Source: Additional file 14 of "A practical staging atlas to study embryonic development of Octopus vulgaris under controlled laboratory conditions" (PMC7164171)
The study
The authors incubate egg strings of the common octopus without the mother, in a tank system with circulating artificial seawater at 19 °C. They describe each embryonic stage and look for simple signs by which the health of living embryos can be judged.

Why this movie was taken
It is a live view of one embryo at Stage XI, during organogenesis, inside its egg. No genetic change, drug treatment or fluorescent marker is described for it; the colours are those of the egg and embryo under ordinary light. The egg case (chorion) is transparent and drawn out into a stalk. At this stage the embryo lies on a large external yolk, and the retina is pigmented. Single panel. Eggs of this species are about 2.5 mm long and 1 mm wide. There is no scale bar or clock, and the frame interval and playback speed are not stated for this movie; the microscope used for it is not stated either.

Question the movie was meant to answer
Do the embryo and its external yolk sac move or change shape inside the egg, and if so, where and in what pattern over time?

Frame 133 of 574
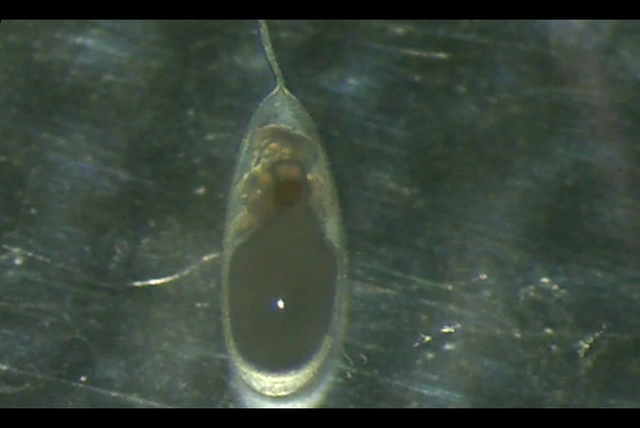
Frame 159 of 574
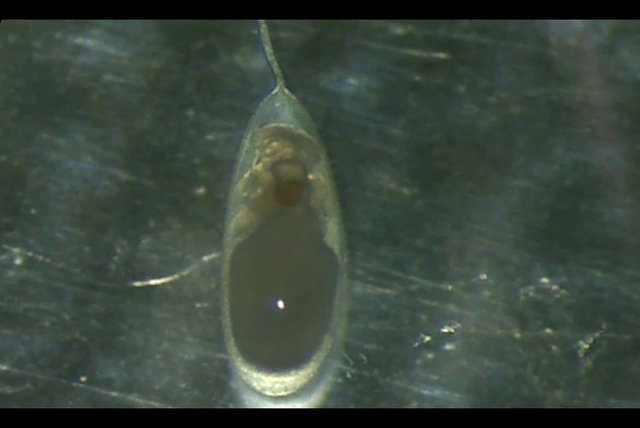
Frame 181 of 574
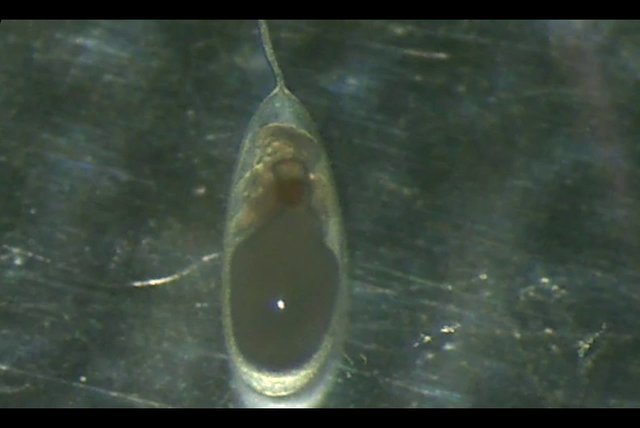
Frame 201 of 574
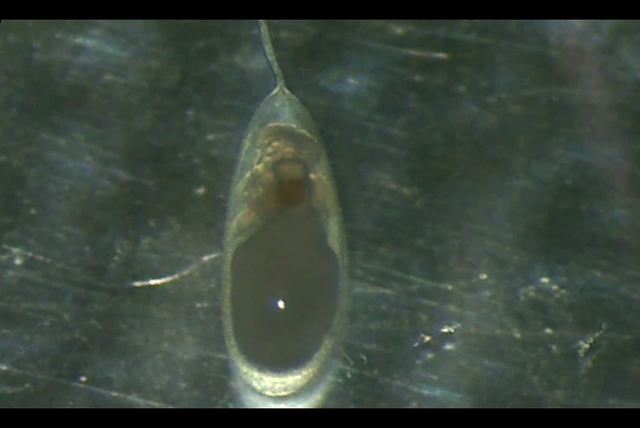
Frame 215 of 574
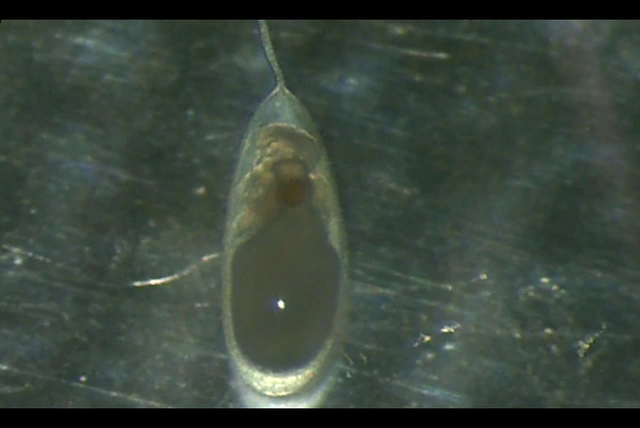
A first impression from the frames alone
The same spot starts an abrupt notch twice, about 435 frames apart. Seen: at about 130 and again at about 565 a smooth edge becomes a sharp shoulder with a notch within roughly ten frames, at the same place and from nearly the same preceding outline. Everything else in the cycle is slower. Inference: a preferred initiation site, such as a local pacemaker or the most excitable part of the envelope near the arm crown, with a long recovery. The quiet phase is long, so a brief look at a healthy embryo could wrongly suggest that it is inactive. Only one interval is recorded, so regularity is not shown.

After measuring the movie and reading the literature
Octopus yolk waves start on one embryonic side
In two recordings of octopus eggs, the waves of contraction over the yolk sac travel one way from the same side of the embryo, and in the recording where the embryo turns inside its egg the leading side turns with it (33 of 33 clearly sided waves); what starts the waves is untested.

What could not be tested comes first. The cause of the waves needs lesion, cooling or calcium imaging, so 'pacemaker' and 'long recovery' stay inference. A check that every wave in the second movie begins with a sharp notch was inconclusive: the shoulder brightening preceded the polar bulge in only 5 of 12 cycles. No late-stage negative control was usable.

Before its heart beats, the octopus embryo contracts the muscular envelope around its yolk. The first reader saw a notch form twice at one place. That holds: the two strongest changes in the notch region lie a pixel apart, (244,333) and (244,334), with nothing comparable in control pairs, and half-rise times differ by 431-434 frames at four of five probes. The background is steady and the footage is not looped. Close-ups show the same change from smooth edge to shoulder. The onset is quick only to half height.

After the notch, a bulge runs down the right flank, round the free pole and up the left flank, fading near frame 460. So the spot rests for long, but the whole yolk is quiet for only about 100 of 434 frames.

One interval in a hardly turning embryo cannot say whether the site belongs to embryo or egg case. Additional file 1, made to show rotation, can address this for the wave's direction. It holds 38 waves at 24.05 +/- 1.64 frames. As the embryo makes about one turn, unfiltered bulge times are left first in 17 of 17 waves, then right first in 16 of 16, with 4 mixed waves at the changeover; filtered phases agree, and static background shows no such rhythm. The lead is largest when an eye faces the viewer. Both times the leading side is away from the large swellings, as in the main movie; one sharp shoulder is clear there. By the paper's axes this side is probably anterior.

Against a simple picture: the first waves are left first where the rotation fit predicts none or the reverse, less than a full turn is seen, and the two cycle lengths differ if native frame rates are equal. The two files may show one embryo.

A pacemaker would explain a fixed side, but so would a wave circulating through the embryo or a mechanically favoured margin. The source paper reports peristaltic yolk contraction from Stage IX to XVI; the passages read give no origin, direction or interval. What is left as new is the embryo-fixed leading side and one-way travel in these two recordings. Older cited work was unreadable and may contain it.

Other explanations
1. Leading side fixed to egg case, gravity or lighting. FOR: the main embryo barely turns (eye moves about 3 px), so that movie cannot exclude it. AGAINST: side reverses in Additional file 1, 17/17 then 16/16. 0.03.
2. Re-entrant or blood-driven wave that passes through the embryo and re-emerges, with no pacemaker. FOR: one wave at a time, fixed direction, about 100 unseen frames before the next notch. AGAINST: nothing direct. 0.3.
3. Mechanically favoured spot: contraction is broad but shows first where the yolk edge is free of arm bases. FOR: veil over the spot; notch timing in Additional file 1 is inconsistent. AGAINST: the bulge travels on around the pole. 0.25.
4. Artefact (drift, codec, loop). AGAINST: stable background, no loop, confined change. 0.01.
5. Two notches at one place by chance. FOR: only one interval in the main movie. AGAINST: 33 of 33 sided waves obey one rule in the other file, though that tests direction rather than the spot. 0.04.

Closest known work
PMC7164171 (opened, the source): nearest known. Same movie and the peristaltic yolk waves. What is left as new: the leading side is fixed to the embryo while it turns, travel is one way over the free pole, and the near-regular interval. PMC6899024 (opened, passages): Octopus insularis hearts from stage XV and a cardiac-ganglion pacemaker idea for adults; no yolk waves in the passages returned. PMC9641376 (opened, passages): heart and breathing rates in late Loligo embryos; no yolk waves in the passages returned. The source paper's references 12 and 33 on the yolk envelope could not be read and may already describe the origin or direction.

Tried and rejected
Thresholded row-by-row edges were noisy at the veiled notch. Per-row strip phases on the left of Additional file 1 were incoherent from low contrast and sign flips; replaced by edge-following signals and unfiltered bulge times. Single-harmonic fit in the main movie misordered the right flank. The cycle-by-cycle notch test in Additional file 1 was inconclusive: shoulder peak before the polar bulge in 5 of 12 cycles. Additional file 15 is unusable as a negative control, so absence at late stages is untested. Nine literature searches found no cephalopod yolk-wave paper other than the source.

